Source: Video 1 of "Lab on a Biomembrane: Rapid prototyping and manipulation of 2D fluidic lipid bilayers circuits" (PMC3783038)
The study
The authors use a multifunctional pipette, whose flow is confined to a spot 50–100 µm wide, to deliver small lipid vesicles (25–50 nm) to a glass surface and build supported lipid films there. The system is cell-free.

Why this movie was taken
It accompanies Figure 2, on film deposition. It is an edited time-lapse that opens with a title card and covers several experiments: deposition of POPC vesicles; deposition of DOTAP vesicles (1:1 soy phosphatidylcholine and cationic DOTAP); a series of patches made by rapid switching between two labelled POPC suspensions, the ratio changing in 10% steps; and DOTAP vesicles applied to the centre of an existing POPC patch. Fluorescence reports labelled lipid; in the figure POPC-488 is green and POPC-655 purple. Exact panel order, colours in the video and frame interval are not stated. The matching figure images cover about 3 to 15 min per experiment; figure scale bars are 100 µm.

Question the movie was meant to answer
How do the size, shape and fluorescence of the lipid patches change over time with the different vesicles supplied?

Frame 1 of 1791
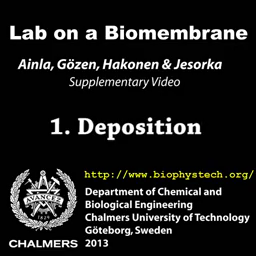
The system is a cell-free model membrane: phospholipid vesicles 25–50 nm across, a clean glass surface, and a pipette whose recirculating flow confines the vesicles to a spot 50–100 µm wide. In other work on hydrophilic glass, zwitterionic vesicles such as POPC adhere, flatten and rupture, often helped by neighbouring vesicles or exposed bilayer edges, and the pieces merge into a single bilayer resting on a nanometre-thin water layer. Lipids in that bilayer stay fluid and diffuse sideways at roughly a few µm² per second. Vesicles carrying cationic DOTAP should be drawn more strongly to negatively charged glass, and that adhesion could pull the membrane outward beyond the supplied spot.

The experiment therefore asks how lipid charge and supply set a patch's growth, shape and composition. Labelled lipid reports where membrane material gathers, although brightness alone cannot separate intact adsorbed vesicles from fused bilayer. Switching between two labelled POPC suspensions tests control of composition, and adding DOTAP vesicles to an existing POPC patch tests whether new lipid enters and expands it.

No membrane is visible yet: this frame is only the "Deposition" title card, so it gives no evidence about the starting state of the glass or vesicles.

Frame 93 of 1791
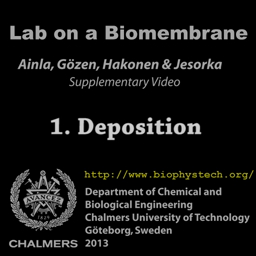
The membrane system has still not been shown: through frame 93 the movie holds its title card, which only begins to fade at the end, so no vesicle, glass surface or lipid patch can be judged. The dimming is an editing transition and says nothing about labelled lipid, such as bleaching or loss of membrane.

These frames also cannot count as a zero-lipid baseline or as a lag before vesicles adhere and rupture, because the glass is not being imaged here. The first experimental frames will have to show whether deposition starts from bare glass or whether a patch is already present when the recording opens.

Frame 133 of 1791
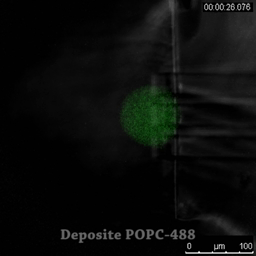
POPC-488 vesicles are now reaching the glass just in front of the pipette tip, and labelled lipid fills a round zone about 82–85 µm across, within the 50–100 µm expected for the confined flow. The recording catches the start: the clock reads 13 s with the tip in view and no detectable label, though the image is still fading in; label first shows at about 20 s and doubles by 26 s. The glass was therefore free of visible labelled film, although unlabelled or very sparse lipid cannot be excluded.

The zone has a fairly distinct edge and almost no label beyond it, which fits outflow being drawn back into the neighbouring channels before vesicles can escape. Its shape is thus probably set by the flow, not yet by a spreading membrane. Label is faint, grainy and roughly even, without a brighter advancing rim. That could be vesicles still suspended in the stream, vesicles adsorbed on the glass, or early bilayer pieces; these frames cannot separate them. Label that persists after the supply stops would show that lipid had attached.

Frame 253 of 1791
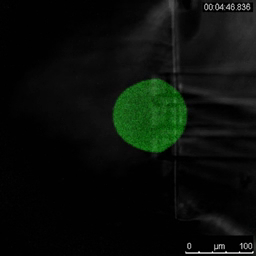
POPC-488 is accumulating on the glass and has probably become a continuous bilayer patch. Label rises by about two thirds between 26 s and 45 s, and the grainy zone becomes an evenly bright disc with a crisp edge. Brightness then stays within about 15% to 4:47, as expected if bare glass fills until little room remains for another vesicle to bind and rupture. Vesicles merely suspended in the stream should reach a steady level within seconds, so a rise lasting some 30 s from first label favours attached lipid, although intact adsorbed vesicles are not excluded.

The patch keeps growing after its brightness levels off, from about 93 by 99 µm at 45 s to 110 µm. It gains most width in the first minute and then only 1–2 µm per minute at each side, mainly along the pipette axis. New vesicles probably join at the edge, where glass is still free, or are inserted and push the membrane outward; these frames cannot separate the two.

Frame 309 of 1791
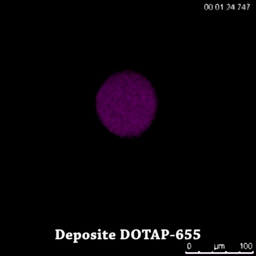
A separate experiment has begun, with its own clock: DOTAP-containing vesicles are now loading the glass and have probably fused into a largely continuous cationic membrane. No label is visible at 20 s, the first appears in the middle of the spot at 26 s, and by 39 s it is still faint and patchy with a ragged border. By 1:05 the centre is much brighter while the margin is still dim, and by 1:25 the margin has caught up, leaving an even disc with a firmer edge. This order suggests that lipid fills the middle of the spot first, where vesicle supply is probably greatest, and the periphery last.

The patch measures about 90 by 97 µm, close to the expected flow spot. Its edge stands still from about 0:55 to 1:05, near 43 µm from the centre, then moves out 2–3 µm by 1:25 and is gaining speed. Spreading driven by attraction to the glass may thus be starting just as the spot fills, although a dim margin becoming detectable could account for part of the gain. Different dyes prevent comparing lipid amounts by brightness.

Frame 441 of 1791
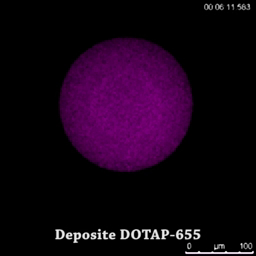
The cationic membrane is now spreading far beyond the spot where lipid is supplied, as expected if negatively charged glass pulls on its edge. Between 1:25 and 6:11 the patch widens from about 90 by 97 µm to a nearly circular 200 µm, roughly quadrupling its area. Its edge advances steadily at about 10–11 µm per minute on every side, several times faster than the later growth of POPC.

If the flow still confines vesicles to 50–100 µm, they probably fuse into the membrane there, and the fluid bilayer slides outward to the edge. Simple stretching is ruled out: bilayers tear after only a few percent, and this patch does not dim overall. Steady edge speed also means that area is added faster as the patch grows, from about 3,500 to 6,000 µm² per minute, so lipid uptake must increase, perhaps because edge adhesion keeps the membrane under tension and favours fusion. A widened flow zone could contribute.

The membrane is equally bright out to about 55 µm from its centre and dimmer beyond. From about 4:15 to 5:30 that whole inner region brightens by roughly a third. Unfused vesicles or extra lipid layers could do this, but changed illumination or detection is also plausible, because the outer zone brightens at the same time and smaller jumps occur elsewhere in the recording.

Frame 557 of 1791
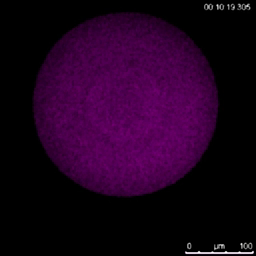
The cationic membrane keeps sliding outward over the glass, but the edge is slowing. From 6:11 to 10:19 the patch widens from about 200 to 275 µm and nearly doubles its area. It stays round and centred on the same point, so the edge is pulled about equally on all sides.

Edge speed falls from about 10 to 8–9 µm per minute, while area grows by a nearly steady 6,500–7,000 µm² per minute. Lipid uptake, which rose with patch size during the earlier spreading, has thus levelled off. Entry through a fixed supply zone, limited by vesicle delivery or fusion, would explain it. Friction against the glass, rising with patch size, could also slow the edge.

Label per area dims modestly, far less than the halving expected without new lipid, and label summed over the patch rises by some 70%, so lipid is still being added. The brighter middle fades by about a sixth while zones further out brighten as the edge passes them. Adsorbed vesicles or extra layers may be feeding the bilayer, although bleaching could contribute; fixed uneven illumination alone cannot explain the fading.

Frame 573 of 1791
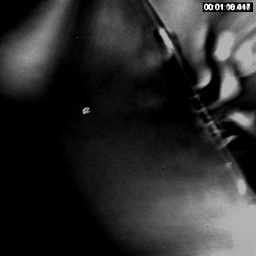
The DOTAP membrane shows no sign of stopping in its last view: it is at most about 2 µm wider at 10:25 than at 10:19, which fits its earlier edge speed but is close to measurement error. Its sudden dimming is an editing fade, since the clock and scale bar dim with it, so lipid is not being lost. The recording therefore ends without showing how far this membrane could spread.

A new experiment then opens, at 1:08 on its own clock, with the pipette tip in place over the glass and no patch of labelled lipid in front of it. Transmitted light shows the pipette, but could not reveal a bilayer only 4–5 nm thick or vesicles of 25–50 nm, so unlabelled or very sparse lipid cannot be excluded. Because no labelled POPC patch is already present, this is probably the composition series, with vesicle delivery not yet started or still too slight to detect.

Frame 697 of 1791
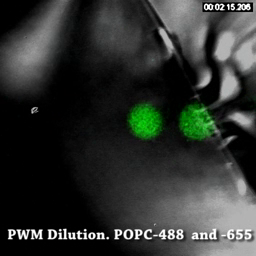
The composition series is confirmed, and POPC membrane is being laid down one patch at a time. From about 1:16 POPC-488 vesicles load the glass at the pipette tip, and label rises almost linearly to 1:44 within a nearly fixed outline. The glass is then shifted about one and a half patch diameters, and by 1:52 a second patch is filling in the same flow spot, slightly dimmer than the first at 2:15.

The first patch travels with the glass and keeps its brightness, edge and size for over 20 s away from the supply. Its lipid has therefore attached rather than merely hanging in the stream. Its failure to spread suggests that POPC growth needs continued vesicle delivery, though the wait is short, and intact adsorbed vesicles remain possible.

The gap between patches carries no visible label, so the flow confines vesicles well. POPC-655 is absent from the first patch, but it reaches the second in two brief, faint pulses about 10 s apart, near 1:57 and 2:07. At the first, POPC-488 signal pauses and dips, so the two suspensions are probably being switched and this site is the first mixture.

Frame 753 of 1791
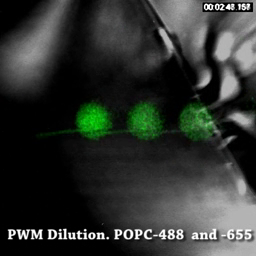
POPC-655 is now entering the membrane alongside POPC-488, so composition starts to vary from patch to patch. After the glass steps again, the second patch has left the supply by 2:20 with a mixed, weaker POPC-488 signal, so it is not merely less filled than the first. A third begins almost unlabelled and gains POPC-488 through 2:45, interrupted by short POPC-655 pulses near 2:27, 2:36 and 2:46, each stronger at the tip than the last.

The pulses thus recur about every 10 s throughout filling, and the patch adds them up. The mixture looks mainly POPC-488 for most of the time because POPC-655 takes a small share of each cycle.

Both lipids occur throughout each patch, and the first two keep their size and separation, so lipid does not visibly cross bare glass. The line joining patches at 2:46 is probably a streak from the glass stepping mid-scan, not a membrane bridge.

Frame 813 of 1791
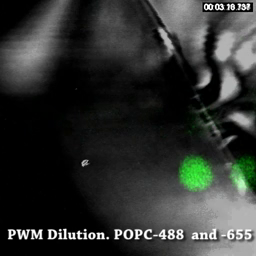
The vesicle supply is being switched between POPC-488 and POPC-655 about every 10 s per cycle, and each membrane patch adds up the pulses into one mixture. At the pipette tip the fourth patch looks faintly POPC-488-labelled at 2:51, weakly mixed at 2:56, POPC-488-rich at 3:02, mixed at 3:07 and POPC-488-rich again at 3:12. Both signals end each cycle higher than the last, but they also fall back between pulses. Attached lipid could not gain and lose label this fast, so part of the signal there is probably vesicles suspended in the passing stream. POPC-655 takes a larger share of each cycle here than in the second and third patches.

Once away from the supply, the first three patches stop alternating and hold nearly steady, with POPC-488 signal stepping down from first to third and POPC-655 stepping up. That lasting gradient is the composition attached to the glass, and lipid does not visibly pass between patches.

By 3:18 the glass has moved to start a second row beside the first patch, which is still compact, with faint POPC-488 label beginning at the tip.

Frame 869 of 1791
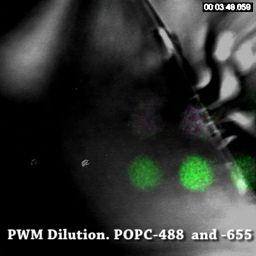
A fifth membrane patch fills at the pipette tip from alternating pulses of POPC-488 and POPC-655 vesicles, gaining lipid with each cycle. Three cycles of about 10 s follow one another: POPC-488 peaks near 3:23, 3:33 and 3:43, and POPC-655 about 4 s later each time, each peak higher than the one before. Attached lipid is thus probably accumulating beneath the changing signal of vesicles in the stream. The finished first patch stays steady throughout, so detector or display switching does not explain the alternation. The two labels now peak at similar strength, so the supply is near the middle of the series.

The first patch has now kept its outline for about two minutes without supply, which strengthens the idea that POPC spreading needs fresh vesicles.

At 3:48 the glass is stepping to the next site: the extra patches beside the tip and the first patch are a blend of positions before and after the move, since a fixed speck on the glass doubles by the same distance. They are not new membrane, and their brightness should not be read as composition.

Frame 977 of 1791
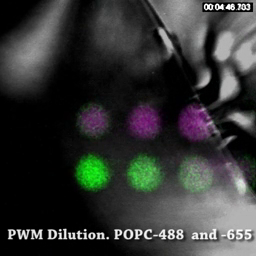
The composition series passes its crossover here: POPC-655 becomes the stronger label in the newest membrane patches. The fifth patch leaves the supply mixed, the sixth finishes mostly POPC-655 with a weaker POPC-488 remainder, and the seventh is richer still in POPC-655 by 4:46. Each site gains its lipid in about half a minute, through three cycles of about 10 s in which POPC-488 still arrives before POPC-655, then keeps its mixture. The displayed signal need not follow lipid fraction linearly, so exact ratios cannot be read from it.

The fifth patch also shows that a mixture need not be even: POPC-488 shows as a rim around a centre richer in POPC-655, from 3:57 to 4:46. POPC-488 is nearly level almost to the edge, whereas POPC-655 falls off well inside it. Diffusion in a fluid bilayer should blur so thin a rim within about that time, so intact or immobile vesicles may sit at the edge, the two streams may wet slightly different areas, or the two channels may image different apparent widths.

The first three patches keep their size, separation and graded composition, showing again that lipid does not visibly exchange across bare glass.

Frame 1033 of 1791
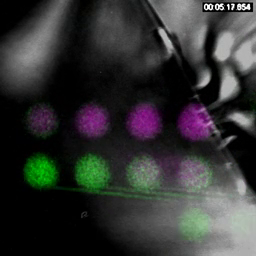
The eighth patch fills mostly with POPC-655, but the supply still alternates. At the pipette tip it looks faintly POPC-488-labelled at 4:51, weakly POPC-655 at 4:58, mixed at 5:02, stronger in POPC-655 at 5:07, mixed at 5:12 and strongly POPC-655 at 5:17. Stream signal probably still overlies the growing deposit.

The finished patches keep their graded mixtures and outlines. The first dims by about a fifth as it is carried to a new position, then stays level for about 26 s; it had dimmed similarly when carried the same distance in the first row and recovered when moved back, so uneven illumination explains this better than lipid loss. The fourth also has a POPC-488-rich edge about two minutes after its supply ended, so the fifth's rim was not unique; unfused vesicles or channel mismatch remain possible.

The flow does not confine vesicles perfectly: a faint POPC-655 smear between the third and fourth patches moves with the glass and holds its brightness, so some lipid probably escaped and attached. At 5:17 the streaks and pale lower patches are the first row caught mid-scan as the glass moves toward a third row.

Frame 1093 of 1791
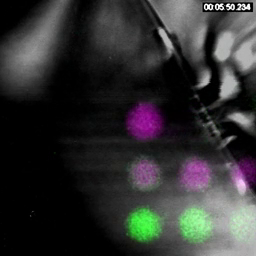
The ninth patch, first of the third row, is built almost entirely from POPC-655, so the series is nearing its POPC-655-rich end. Label is barely detectable at the tip at 5:22, rises overall to 5:47, and by 5:50 the finished disc has moved one step away, bright and intact. The supply still alternates, but POPC-488 now arrives only in weak, brief pulses near 5:31 and 5:41, each of which halts or slightly lowers the rise in POPC-655. The 10 s cycle is therefore unchanged and only the share given to each suspension has shifted.

The fifth patch still has its POPC-488-rich rim at 5:50, about two minutes after its supply ended. Fluid lipid should have mixed by then, so intact or immobile vesicles at the edge remain plausible. A POPC-655 channel that always images narrower seems less likely, because the ninth patch is slightly wider than the first, although brighter discs look wider.

A faint POPC-655 smear beside the ninth patch, toward the tip, may be lipid deposited as the glass moved. Finished patches otherwise keep their order, spacing and mixtures.

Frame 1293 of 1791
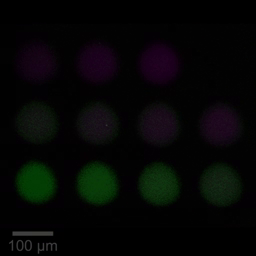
The composition series is complete: the tenth and eleventh membrane patches are built almost wholly from POPC-655. The tenth, filling from 5:50 and finished by 6:20, receives only faint POPC-488 pulses near 6:02 and 6:11; the eleventh rises without a POPC-488 pulse and is bright by 6:43. By 7:01 the pipette is out of view, and the streak and extra faint patches come from the glass moving and the recording fading into the next view.

A later, untimed view shows eleven discs, the number expected for 10% steps from one suspension to the other. POPC-488 falls and POPC-655 rises largely stepwise, with the displayed signals crossing between the fifth and sixth patches; the sixth looks less POPC-655-rich here than at the tip, probably because display settings differ. All discs remain about 95–100 µm wide and separate, supporting attached POPC that stays put once supply ends.

In the mixed patches POPC-488 reaches about 5–10 µm further out than POPC-655, giving the POPC-488-rich rims, while the two end-member discs have similar widths. This argues against a simple channel-size mismatch; different flow footprints plus poorly mobile lipid at the edge could explain it, and POPC-655 might also dim POPC-488 in the centre by energy transfer. The final dimming is an editing fade.

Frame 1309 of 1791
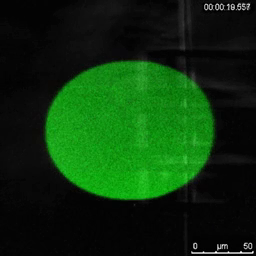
A new membrane system is in view: a ready-made POPC-488 patch on glass, probably the starting point for adding DOTAP vesicles at its centre. Its label is nearly even and ends at a crisp edge about 20 s into this experiment's clock, as expected for a largely continuous bilayer, although adsorbed vesicles could still contribute. Its deposition is not shown.

The patch measures about 138 by 114 µm, larger than the first POPC patch, so it probably received vesicles for longer or over a wider flow zone. Its long axis follows the pipette, as did the first patch's later growth, which suggests that the flow footprint sets POPC shape and adhesion then holds it.

No central zone differs in label, so DOTAP entry cannot yet be seen; unlabelled or sparse DOTAP lipid is not excluded. The mild brightness gradient is probably uneven illumination or pipette shading. If new lipid fuses in, the patch should expand, and the existing POPC should be pushed outward or diluted.

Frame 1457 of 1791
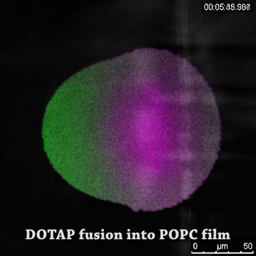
DOTAP lipid is entering the POPC membrane and mixing sideways through it. From 0:32 POPC-488 signal falls in a narrow zone and by 0:39 DOTAP label replaces it; by 1:11 this is a sharp lens about 75 µm long across the pipette axis, and by 5:38 it grades over tens of µm into POPC-488. That distance fits minutes of lipid diffusion, so this patch is probably a continuous fluid bilayer, although adsorbed vesicles may remain in the brightest core.

The outline first creeps outward all round, by 2–3 µm up to about 2:15, even at the far POPC end where no DOTAP label has arrived, as expected if new lipid pushes the existing membrane outward. The far end then stops, while both flanks bulge once DOTAP label reaches them, fastest from about 2:15 to 4:15, to about 10 µm beyond their start. The patch grows from 138 by 114 to about 146 by 134 µm, roughly 20% in area. Cationic lipid attracted to glass probably pulls those edges outward. On one flank the edge meets a small bright speck fixed to the glass and passes around it, leaving a notch.

By 1:11 the core has lost over 80% of its POPC-488 signal while the patch has gained only a few percent in area, so quenching, lipid exchange or channel blending may add to displacement. POPC-488 later dims at the far end well before DOTAP label arrives there, so bleaching probably contributes.

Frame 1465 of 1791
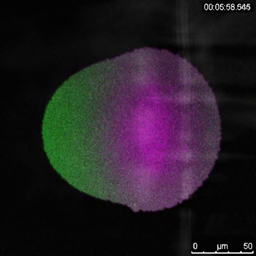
The DOTAP–POPC membrane holds nearly steady from 5:38 to 5:58: its outline stays within about 1 µm all round, and DOTAP label grades into POPC-488 across the same distance. Twenty seconds is short for this system. At a few µm² per second, lipid diffusion would broaden a gradient already tens of µm wide by only a few percent, and even the flanks' earlier average advance, about 2 µm per minute, would be barely measurable. Mixing and spreading may therefore both continue, and the persistent DOTAP-rich core does not by itself prove that vesicles are still arriving.

The two parts of the edge differ in texture. The POPC-rich margin is smooth, whereas the DOTAP-rich margin is finely scalloped and keeps a small fixed notch on one flank. Cationic membrane probably advanced unevenly there, caught or pulled harder at particular spots on the glass, while the POPC edge has barely moved since it was laid down.

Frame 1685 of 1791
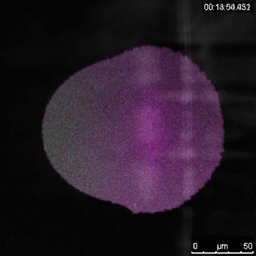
The two lipids keep mixing sideways until DOTAP label reaches the far POPC end, leaving only a shallow gradient by nearly 14 min. There DOTAP label roughly doubles and POPC-488 falls by over a third, steadily and without a moving front. At a few µm² per second, lipids should diffuse roughly 40–60 µm in these 8 min, so this strongly supports one continuous fluid bilayer. POPC-488 meanwhile recovers by nearly half in the DOTAP-rich core, although it falls or stays level elsewhere, so POPC is diffusing back in there. That gain does not balance the loss at the far end, so bleaching, quenching or energy transfer to the other dye probably adds to the dilution.

The DOTAP-rich core fades but persists. Diffusion should have largely flattened it, so slow vesicle supply or adsorbed vesicles are now more likely, although light from the pipette may exaggerate it.

The DOTAP-rich edge advances only about 2–3 µm in total, and the small flank notch remains. The far edge stays put despite gaining DOTAP, so DOTAP arrival alone does not make an edge spread: enough cationic lipid and fresh membrane are probably both required.

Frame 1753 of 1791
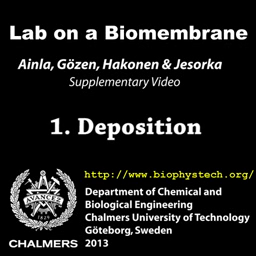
The mixed DOTAP–POPC membrane changes little in its last views, inside a boundary that has essentially stopped moving. From about 13:54 to 15:32 POPC-488 dims by about a tenth at the far POPC end and by similar small amounts in most of the rest of the patch, while DOTAP label hardly changes; the outline, flank notch and scalloped margin stay in place within about 1 µm. At a few µm² per second, lipids diffuse some 20–30 µm in this time, so the gradient could flatten further without any edge movement, but dimming this widespread looks more like bleaching of POPC-488 than exchange.

The patch ends near 150 by 139 µm, about a quarter larger in area than the POPC it started from. The DOTAP-rich core persists, again suggesting slow supply or adsorbed vesicles, with light from the pipette possibly exaggerating it. The edge may have stalled because little new lipid is fusing or because POPC has diluted the cationic lipid's pull on glass; the movie cannot separate these.

The closing title card adds no evidence, so full mixing is not shown.

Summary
This cell-free system builds membranes from small vesicles that attach to glass under a confined flow and probably rupture into fluid bilayers. POPC label first appears at about 20 s, levels off by 45 s, and the patch then creeps to about 110 µm across by 4:47. DOTAP-containing label appears at 26 s and fills a similar spot by 1:25; its edge is already moving out, and the patch spreads well beyond the spot, reaching 200 µm at 6:11 and 275 µm at 10:19, probably because negatively charged glass pulls its edge outward while vesicles keep feeding it.

From 1:08 to 7:01 on another clock, POPC-488 and POPC-655, alternating in cycles of about 10 s, build eleven separate patches of about 95–100 µm; only the first and last receive a single label. Each gains its lipid within about half a minute and keeps it after supply ends.

In the last experiment, DOTAP lipid enters a 138 by 114 µm POPC patch from 0:32, first pushes the whole outline out by 2–3 µm, then bulges its flanks mostly by 5:38, and mixes sideways across it. The patch reaches about 150 by 139 µm by 15:32, and its edge has by then nearly stopped.

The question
The movie answers clearly for size, shape and relative label, and only partly for mechanism. POPC fills quickly, levels off in brightness and stays near its flow spot (frames 127–253). DOTAP stays round while its area grows many-fold, with modest late dimming (283–573). In the series, size and shape hardly vary, while POPC-488 falls and POPC-655 rises stepwise as its share of each supply cycle grows; exact 10% steps cannot be verified from brightness (573–1293). DOTAP added to POPC expands the patch by about a quarter, unevenly, as the labels blend (1309–1753). The first two depositions start from glass without visible label, although unlabelled lipid would not show. DOTAP's final size and complete mixing are not shown, and each continuous growth condition appears once.

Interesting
First, the DOTAP membrane gains area faster and faster until about 6 min, then at a nearly steady 6,500–7,000 µm² per minute to 10:19 while its edge slows. Lipid entry through a fixed zone may limit growth, although friction could contribute. I am moderately sure. Varying vesicle concentration and spot size, or stopping supply, would test it.

Second, mixed patches keep a POPC-488-rich rim for minutes, because POPC-488 reaches 5–10 µm further out than POPC-655, although single-label discs are equally wide. In the authors' second movie, POPC strips likewise keep a rim of their first label after their interior has mixed. That favours intact vesicles or immobile membrane at the edge, perhaps set by the POPC-488 pulse that opens most sites; energy transfer in the centre could add. I am moderately sure. Swapping the dyes and measuring fluorescence recovery after photobleaching at rim and centre would help.

Third, the DOTAP–POPC patch stops spreading while its lipids are still mixing, and its DOTAP-rich margin stays scalloped, with a notch where the edge met a speck on the glass. POPC may dilute the adhesion, fresh lipid may run short, or glass defects may pin the edge. The stall is clear, its cause is not. Varying DOTAP fraction, supply and glass treatment separately would distinguish these.

